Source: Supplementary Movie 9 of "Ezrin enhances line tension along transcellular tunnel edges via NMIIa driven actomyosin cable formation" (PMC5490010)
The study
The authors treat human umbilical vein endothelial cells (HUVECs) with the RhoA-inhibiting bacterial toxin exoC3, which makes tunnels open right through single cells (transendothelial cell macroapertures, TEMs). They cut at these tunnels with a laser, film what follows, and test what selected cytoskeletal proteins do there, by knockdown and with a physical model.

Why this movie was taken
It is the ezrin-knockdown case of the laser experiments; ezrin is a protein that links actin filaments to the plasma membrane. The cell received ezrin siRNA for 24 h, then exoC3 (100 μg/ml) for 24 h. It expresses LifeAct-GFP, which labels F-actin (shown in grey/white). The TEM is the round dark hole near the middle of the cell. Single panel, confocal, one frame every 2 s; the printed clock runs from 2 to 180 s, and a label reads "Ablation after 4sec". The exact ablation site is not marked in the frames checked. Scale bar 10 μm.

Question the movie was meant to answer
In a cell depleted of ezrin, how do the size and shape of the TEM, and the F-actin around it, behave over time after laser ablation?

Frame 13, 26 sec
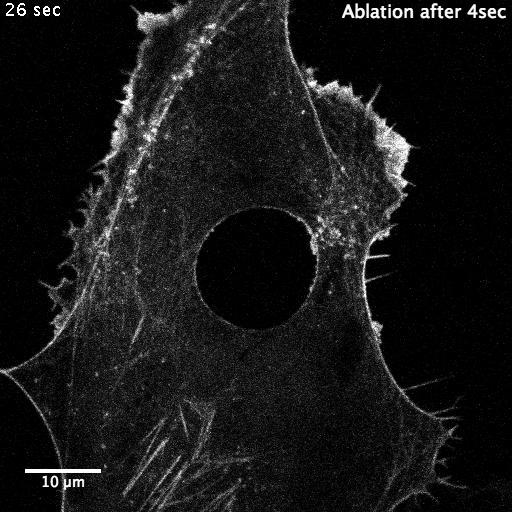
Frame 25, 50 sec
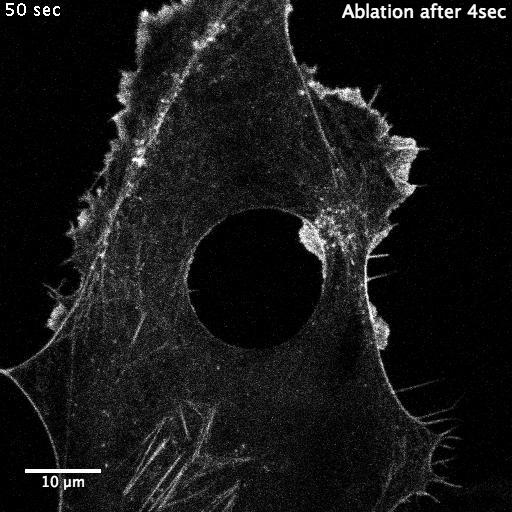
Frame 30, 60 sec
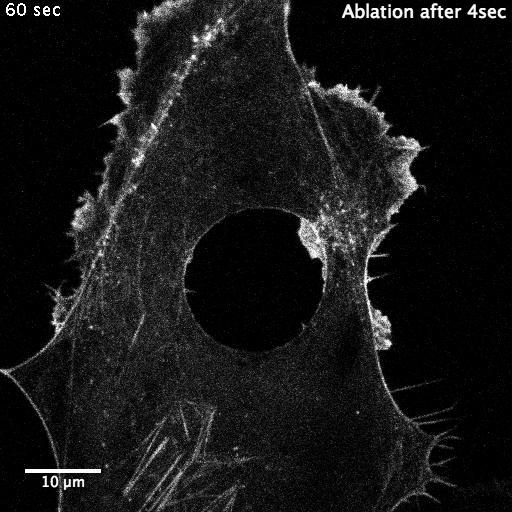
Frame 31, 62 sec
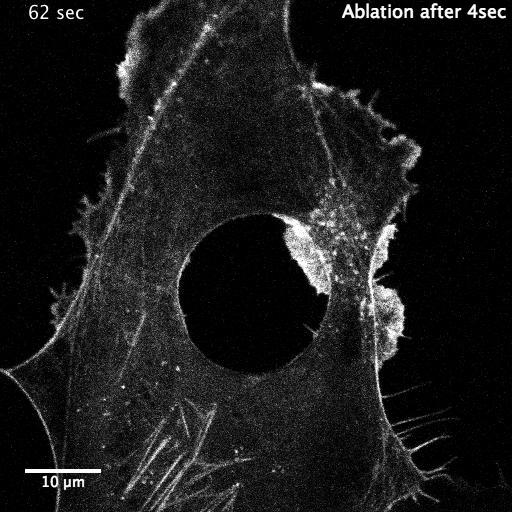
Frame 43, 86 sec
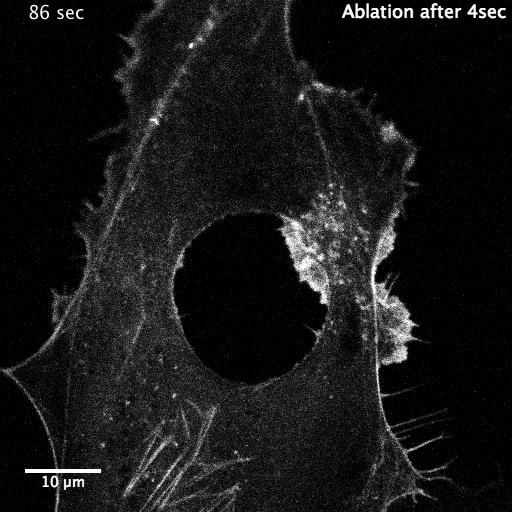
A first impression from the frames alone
Small recoil after the cut, then widening that does not settle within the movie. Seen: the tunnel gains only about 14% in area within 2 s of the cut, yet keeps opening until about 170 s and ends near 3.5 times its starting area. Known: a severed tensile rim should recoil fast and then stop once line tension is restored. Inference: if ezrin loss had already weakened rim tension, there would be little stored tension to release and slow recovery afterwards, giving this small jump and long creep. A partial cut, a different starting size or a tenser cell could give the same result, and knockdown in this cell is not shown.

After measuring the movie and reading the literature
Slow widening is real; small jump stays unexplained
In one ezrin-depleted cell, a hole nicked by a laser widened slowly for minutes, as the authors already report, while its small first jump does not show a slack rim, because the hole's large starting size or an incomplete cut could explain it too.

The tests that would decide this could not be run: size-matched control cuts at equal laser dose, an uncut ezrin tunnel filmed every 2 s, and rescue. What follows rests on one ezrin-depleted cell, three control cuts on two tunnels, and one myosin-depleted cell.

The tunnel is a round hole held by a thin actin rim. A triangle in frame 2 marks the cut on its lower edge. Area rises 13.9% in the next 2 s, against -1.6% in the interval before, and ends about 3.7 times larger, peaking at frame 85. So the first reader's numbers hold, with two corrections. The movie looks like three 30-frame recordings: at frames 30/31 and 60/61 fluorescence recovers and the hole jumps without drift, so about 20 s is probably missing at each join. And net area is flat over the last six frames, although the left rim still creeps as actin sheets fill other sides.

Timing does differ from controls. All three control cuts made 68-91% of their block gain in 2 s; this cell made 14%. The later, long widening is the paper's stated result for ezrin knockdown, 240 s versus 40 s, explained by weak line tension and illustrated with this movie. Against leaning on this cell alone: its area gain at 56 s is no larger than the control mean in Fig. 2e, and a few control tunnels in Fig. 2b gain as much radius.

The small jump is not good evidence for low stored tension. This hole started at 6.0 µm radius, the controls at 1.7-3.7. In square micrometres it gained 15.7 in 2 s; controls 14.4, about 21 and 27.1. The friction model used for these tunnels expects area, not percentage, to compare across sizes (my inference). The myosin-depleted cell, also read as weak-rimmed, jumped most, and the ezrin group curve rises promptly. But the size account is not secure: one control tunnel cut twice gained 60% and 62% at two sizes while its area gain almost doubled, and this cell's radius jump is also the smallest. A partial cut remains a strong rival, since a clear gap in rim actin appears only by frames 8-16.

I accept the slow-recovery half as already published and leave the cause of the small jump open, with size first, partial cut second and slack rim third.

A practical note: the last panel of Fig. 5d is labelled 72'' but matches frames near 172 s, probably a lost digit. Kinetic fits to this movie should use its first 30 frames only.

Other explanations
For the small jump.
Partial or off-centre cut: For: the rim looks continuous at the cut in frame 3 and a clear gap appears only by frames 8-16; rim/cytoplasm actin at 270 degrees falls gradually 2.0, 1.7, 1.4, 1.4, 1.1 by frame 20; widening has steps (9190 to 9958 px, frames 9-10). Against: the hole moves towards the cut at once; a 2 s interval cannot tell quick refill from an uncut ring. About 0.3.
Reader's low stored tension: For: smallest percentage and linear jump of the measured cuts. Against: area gain overlaps controls; NMII depletion, which the authors also read as weak line tension, jumped most (1 of 1 cell, x3.60, 87 µm2); the ezrin group curve has a prompt rise. About 0.15.
Lower membrane tension after ezrin loss (reported in MDCK cells): Against: it predicts a smaller final hole. About 0.1.
For the long widening.
Cell-to-cell difference (thinner or tenser cell, size): For: scatter in Fig. 2b. Against: Fig. 5e group curve. About 0.3.
Unmarked repeat cuts in the two gaps: For: in Movie 4 a 30-frame join is followed by a second cut (+62% at frames 32-33). Against: no mark and at most 1% change at frames 32-33 and 62-63. About 0.1.

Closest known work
PMC5490010 (source, opened): nearest; same movie, same prolonged widening, same weak-line-tension explanation. Left as new: only the two-phase split for this one cell, which its group curve does not support, plus a note on the clock and the figure label.
PMC10959525 (opened in passages): caveolin-1 depletion; opening speed as area rate (1.1 versus 2.4 µm2/s) tied to membrane tension; says actin cable assembly controls opening after ablation. Same tunnels and model; spontaneous opening, another protein, no cut.
PMC4592969 (opened in passages): ezrin loss lowers membrane tension and raises cortical tension in MDCK cells; no tunnels, no cuts.
PMC6424563 (abstract in search results only, not opened): junctions recoil faster after anillin depletion, against expectation.

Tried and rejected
Threshold drift as the cause of growth: rejected; areas at thresholds 12 and 14 differ by about 1-2%, 14 and 18 by about 2-4% in frames that do not leak; 18 leaks in a few frames and 22 in many. Drift: static stress fibres within 0.3 px. Repeat cuts at the joins: no mark or fast change, not fully excluded. Discarded: late NMII frames (leaks), radial profiles from a fixed centre after about frame 30 (the sheet covers the rays), Movie 8 as baseline (1 frame/min, tunnel still forming). My first version gave size 0.7 as the cause of the small jump; lowered to 0.45, because the two cuts of one control tunnel gave equal percentages at different sizes.

